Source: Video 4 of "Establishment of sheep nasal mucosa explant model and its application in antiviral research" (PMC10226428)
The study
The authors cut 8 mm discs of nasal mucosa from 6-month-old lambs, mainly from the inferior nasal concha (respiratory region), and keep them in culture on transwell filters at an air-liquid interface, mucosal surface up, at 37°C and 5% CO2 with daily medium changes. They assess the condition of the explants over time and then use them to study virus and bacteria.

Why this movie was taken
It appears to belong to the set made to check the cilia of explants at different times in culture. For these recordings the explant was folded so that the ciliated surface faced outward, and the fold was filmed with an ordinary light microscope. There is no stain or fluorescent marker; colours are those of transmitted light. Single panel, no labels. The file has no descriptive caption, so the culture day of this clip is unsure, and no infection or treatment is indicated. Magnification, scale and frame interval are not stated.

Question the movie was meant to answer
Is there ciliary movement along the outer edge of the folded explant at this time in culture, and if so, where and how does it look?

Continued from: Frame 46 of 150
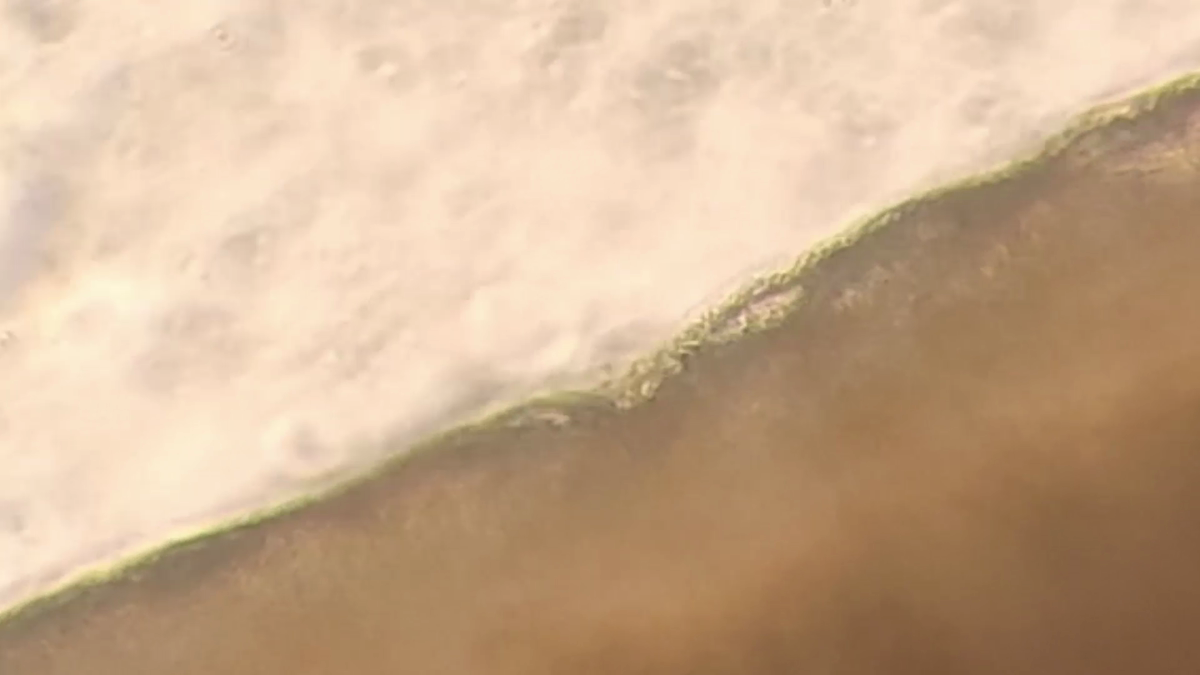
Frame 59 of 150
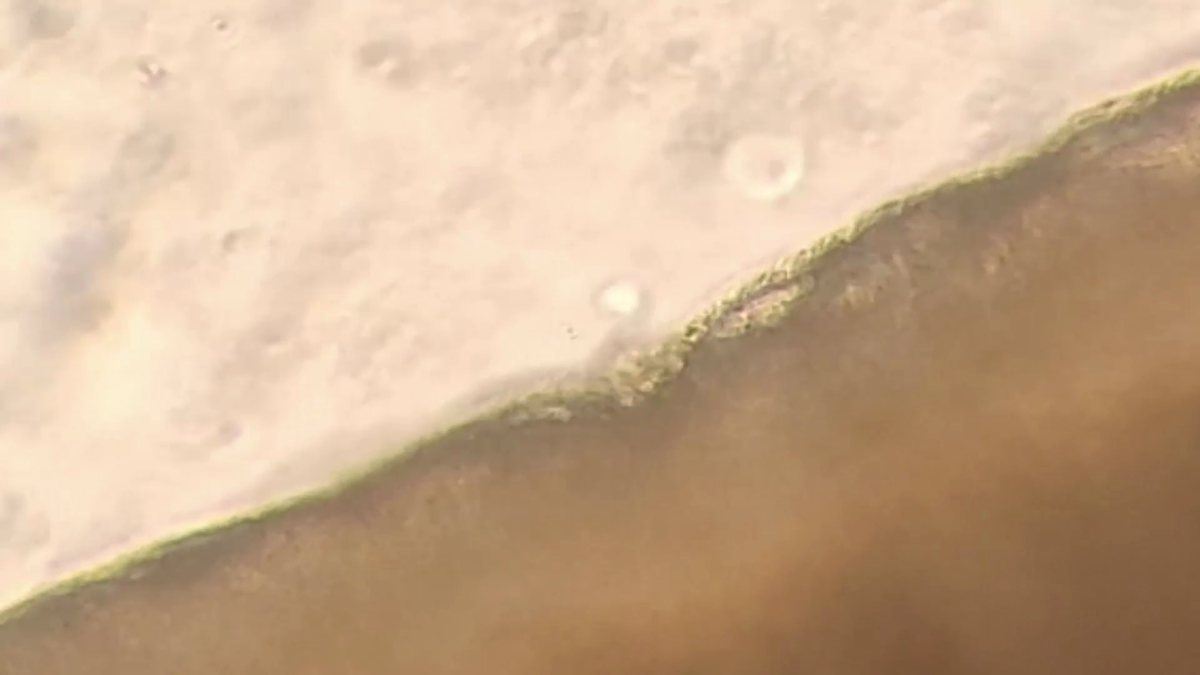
Fluid close to the mucosa carries material steadily along it, as expected from ciliary transport. The ringed body that was beside the smooth crest sharpens, follows the crest to the ragged stretch and rises past it. The larger ring ahead of it, somewhat farther from the border, passes the ragged stretch and then the pale pocket in the same direction, and small dark specks much farther out move nearly parallel to them. These are probably shed cells or mucus droplets changing focus.

The first body outpaces the distant specks by up to twofold and slows by roughly a third as it reaches the ragged stretch. Passive flow past a still wall should be slowest near it, whereas beads over beating nasal cilia move fastest nearest the ciliated edge (PMC5510807), so this favours multiciliated cells pushing fluid from the surface. The slowing could mean disturbed flow at the notch; fewer working cilia is less likely, because the border texture changes most strongly there.

The large blurred body sways together with the soft shadows in the fluid, so it is probably an optical or out-of-focus effect. The epithelium stays continuous, and no individual stroke is resolved.

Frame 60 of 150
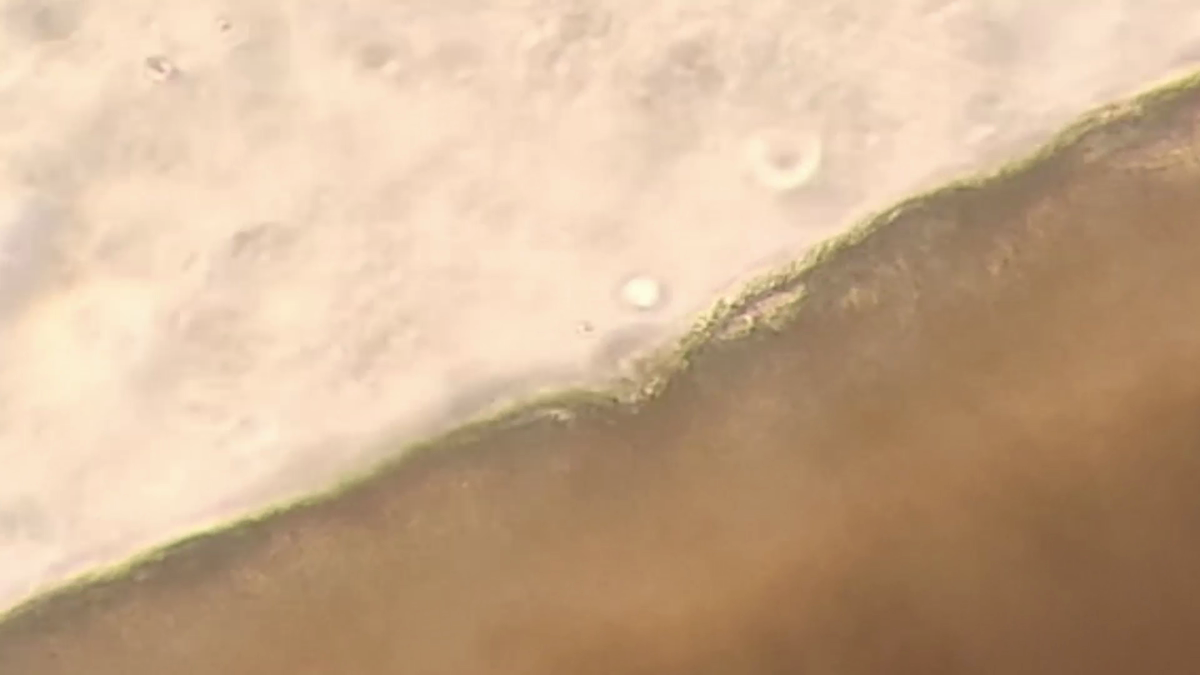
Fluid beside the mucosa keeps carrying material along the crest. The bright body above the ragged stretch and the ringed body beyond the pale pocket both advance, while the small dark speck near the bright body moves the same way but less far. Most settled bodies farther out shift much less, so camera movement alone cannot explain this. The shared direction fits multiciliated cells pushing fluid with aligned effective strokes, although a wider current could carry all three at different depths.

The bright body keeps moving past the ragged stretch, so whatever slowed it there did not hold it.

The large blurred body swings away from the tissue by a larger step than the transported bodies, and soft shadows in the fluid shift the same way. It probably sits outside the focal plane and moves with the camera or optics, so it does not show an eddy. The ragged stretch looks less granular, probably through focus. The epithelium stays continuous, and no stroke is resolved.

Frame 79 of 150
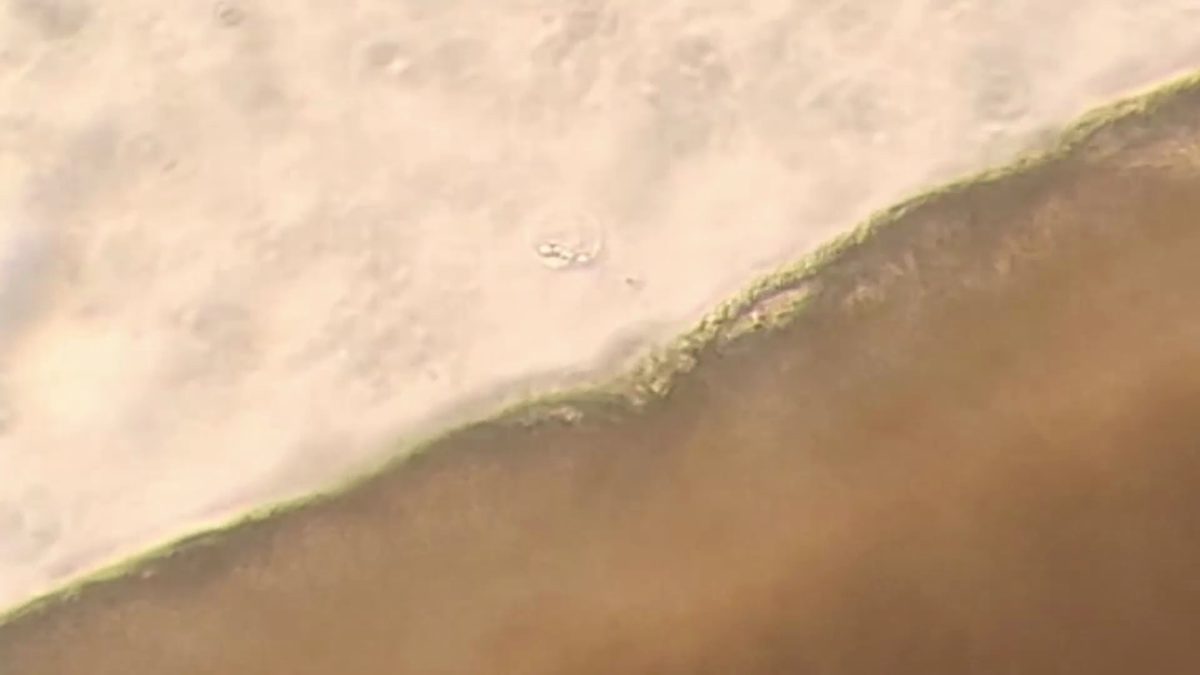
Fluid is streaming along the mucosa in one sustained direction, as expected if multiciliated cells share an effective stroke. The ringed body passes well beyond the pale pocket and out of view at a fairly even pace. The bright body turns dark, closes in on the epithelium over the pale pocket and then skims along the apical border, still advancing at the end of this interval. It slows only mildly beside the pocket and then regains pace, so the surface there keeps propelling it. A granular cluster and a small companion follow from upstream, keeping their spacing. The cluster ends inside a thin rounded outline, perhaps a shed, swollen cell or a mucus droplet.

A body much farther from the surface also travels parallel to the crest, at about two-thirds of the ringed body's speed, while settled debris stays put. The current is therefore broad and apparently weaker away from the tissue, which favours drive from the surface over mounting drift, though depths are unknown and one nearby speck moves more slowly.

The large blurred body still sways in step with soft shadows across the fluid. The epithelium stays continuous, and individual strokes remain unresolved.

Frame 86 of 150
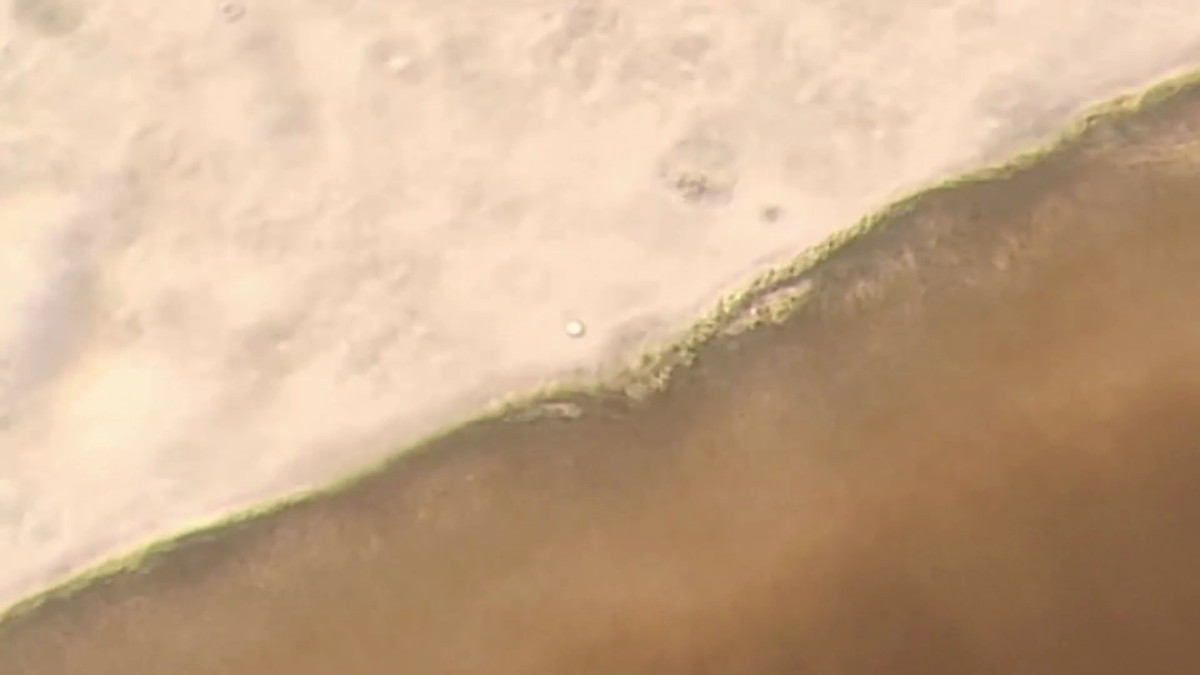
The current along the mucosa holds its direction and speed, which fits multiciliated cells with aligned effective strokes pushing fluid continuously. The granular cluster and its companion move together from above the ragged stretch to the level of the pale pocket, nearly parallel to the crest and with little change in spacing. A small bright body, probably a mucus droplet or shed-cell fragment, comes into focus beside the smooth crest and travels toward the ragged stretch.

This droplet is much closer to the apical border than the cluster, yet covers a similar distance per frame. Flow therefore does not fall off clearly across this near zone, so the weakening I inferred applies, if at all, farther out. Passive flow would normally slow toward a still wall, so the droplet's pace still favours drive from the surface, though depths are unknown.

The cluster's granules shift within the rounded outline, perhaps from tumbling, though refocusing also contributes. The large blurred body retreats and returns with the soft shadows of the whole fluid, so it is not a marker of flow. The epithelium stays continuous; strokes remain unresolved.

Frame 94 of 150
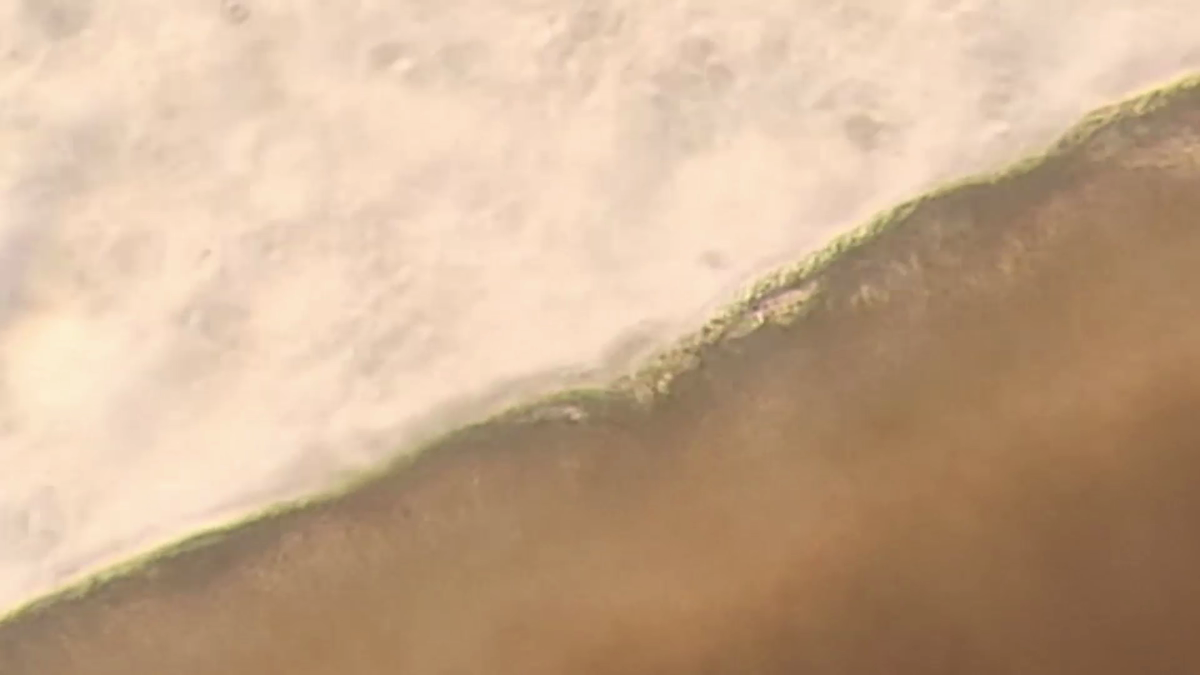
Multiciliated cells are probably still propelling fluid steadily along the mucosa, including past the ragged stretch. The droplet that was nearing it dims, reappears as a dark speck on the same path and travels parallel to the apical border almost to the pale pocket. It is probably one body changing contrast through focus. It does not slow at the ragged stretch and may even quicken slightly, which argues against a local loss of propulsion there, although neighbouring cilia could carry fluid across a small inactive patch.

The granular cluster, farther from the surface, covers a similar distance but draws closer to the epithelium beyond the pocket. Its companion blurs but keeps moving ahead of it and also closes on the apical border. Cilia could be drawing fluid inward there, or the outward-bulging crest may simply meet the current. Upstream, a new ringed body appears beside the smooth crest.

The large blurred body approaches, then retreats, together with soft shadows across the fluid, which fits an out-of-focus layer or camera shake. The epithelium stays continuous; strokes remain unresolved.

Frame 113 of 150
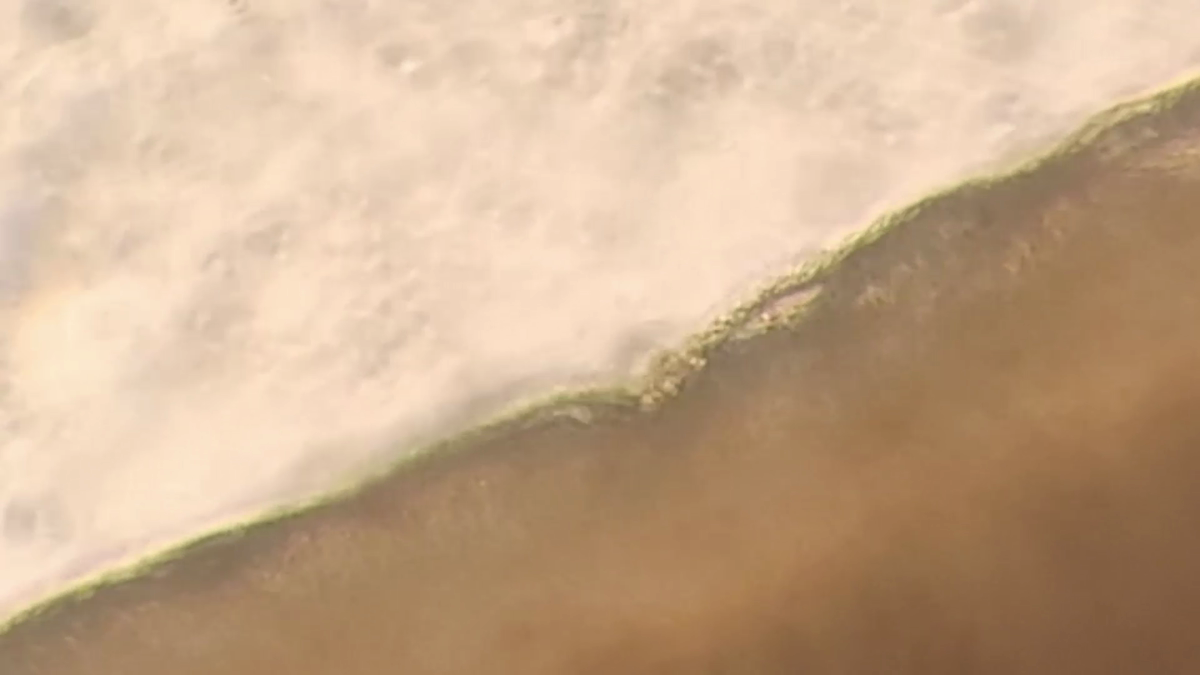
Multiciliated cells are probably still moving fluid and debris along the epithelium, but transport close to the surface is uneven. The ringed body, perhaps a shed cell or mucus clump, travels beside the smooth crest to the ragged stretch. It alternates between dark and bright, probably by tumbling or passing through focus. It slows by about a third at the ragged stretch, then regains some pace, turns granular and settles closer to the apical border over the pale pocket, where it is still advancing. Contact with mucus or an eddy at the notch could slow it. Weaker beating is less likely, because the border texture changes most vigorously along this part of the epithelium. A second faint ring enters beside the smooth crest behind it.

The earlier droplet passed the ragged stretch freely. That droplet and the granular cluster also continue past the pocket before fading, so propulsion persists beyond it.

The large blurred body makes repeated excursions in step with soft shadows across the fluid, so it is probably outside the focal plane. The epithelium stays continuous, and no stroke is resolved.

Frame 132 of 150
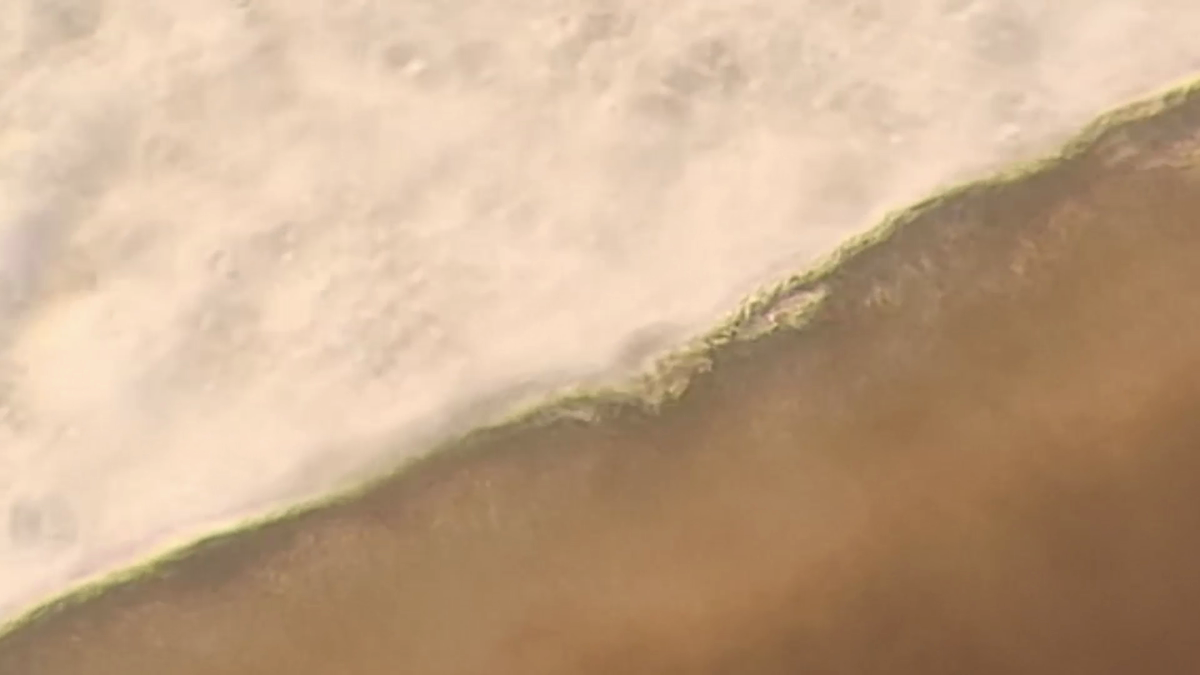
Fluid still streams along the epithelium in the same direction, so multiciliated cells are probably still propelling it. The granular body from the last note stays against the apical border as a dark smudge and is swept on well beyond the pale pocket at a steady pace. A second rounded body, perhaps a shed cell or mucus droplet, emerges at the ragged stretch, follows the same route beside the border and passes the pocket. Beyond it, this body turns dark and granular and slows by about a third where it meets the border, but keeps moving until near the end of the interval. Contact with surface mucus or cilia, movement out of the focal plane or weaker local beating could slow it. Slowing is therefore not confined to the ragged stretch, which weakens the case for a special ciliary defect there.

Far from the tissue, a faint ringed body appears to move the same way more slowly, though it overlaps settled debris and is hard to follow.

The rounded haze at the ragged stretch stays put as material passes, which favours attached mucus or loosened surface material. The large blurred body keeps swaying with the other soft shadows. The border looks more streaked, with strands across the pale pocket, but focus may explain this; no stroke is resolved.

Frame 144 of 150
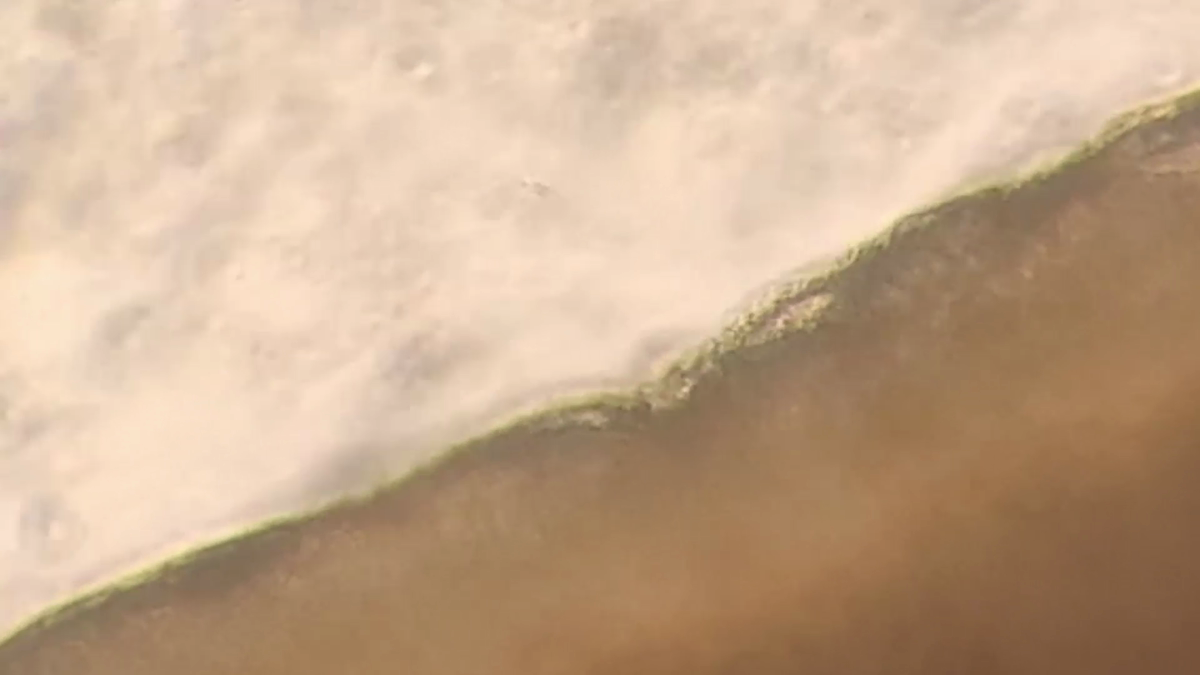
Fluid well away from the epithelium is still flowing along the mucosa in the same direction, so multiciliated cells with a shared effective stroke probably keep driving a broad current late in the clip. A small bright body, perhaps a mucus fragment or shed-cell debris, travels almost parallel to the crest in fairly even steps, while settled bodies hold their places. It gains a dark edge and shrinks, consistent with tumbling or leaving focus. At this distance, background convection could still contribute, and no comparable body can be followed close to the border to compare speeds.

At the end, mucosa and settled debris shift together and the fluid's texture changes broadly, so this is a camera or focus change rather than tissue movement. The shadows that appear beside the smooth crest may likewise be newly revealed debris. The strands across the pale pocket give way to a granular pattern, so they were probably not new tissue structures. The epithelium remains continuous; strokes remain unresolved.

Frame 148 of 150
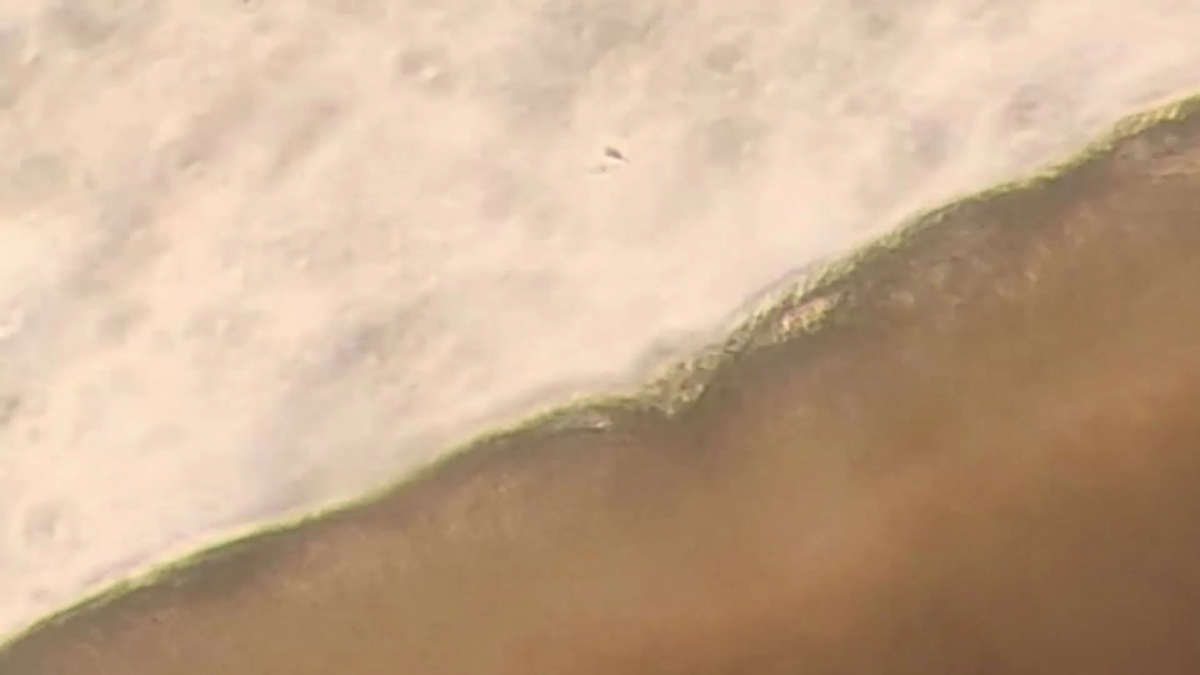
Fluid away from the mucosa keeps flowing in its established direction, so multiciliated cells with a shared effective stroke are probably still driving it near the end of the clip. The small body from the last note advances in every frame, almost parallel to the crest, while settled debris nearby stays put. It sharpens into a dark fragment with a paler trailing piece at nearly constant spacing, so it is probably one piece of debris or two joined by mucus. It was therefore not leaving view as its earlier shrinking suggested, but changing focus or orientation. Its steps vary slightly, and at this distance convection could still contribute.

The apical border again shows fine oblique ridges with a common lean, beside the pale pocket and farther along the crest. These could be cilia in coordinated rows or folded surface mucus, but the final sharpening is abrupt and partly optical. The epithelium remains continuous, and no stroke is resolved.

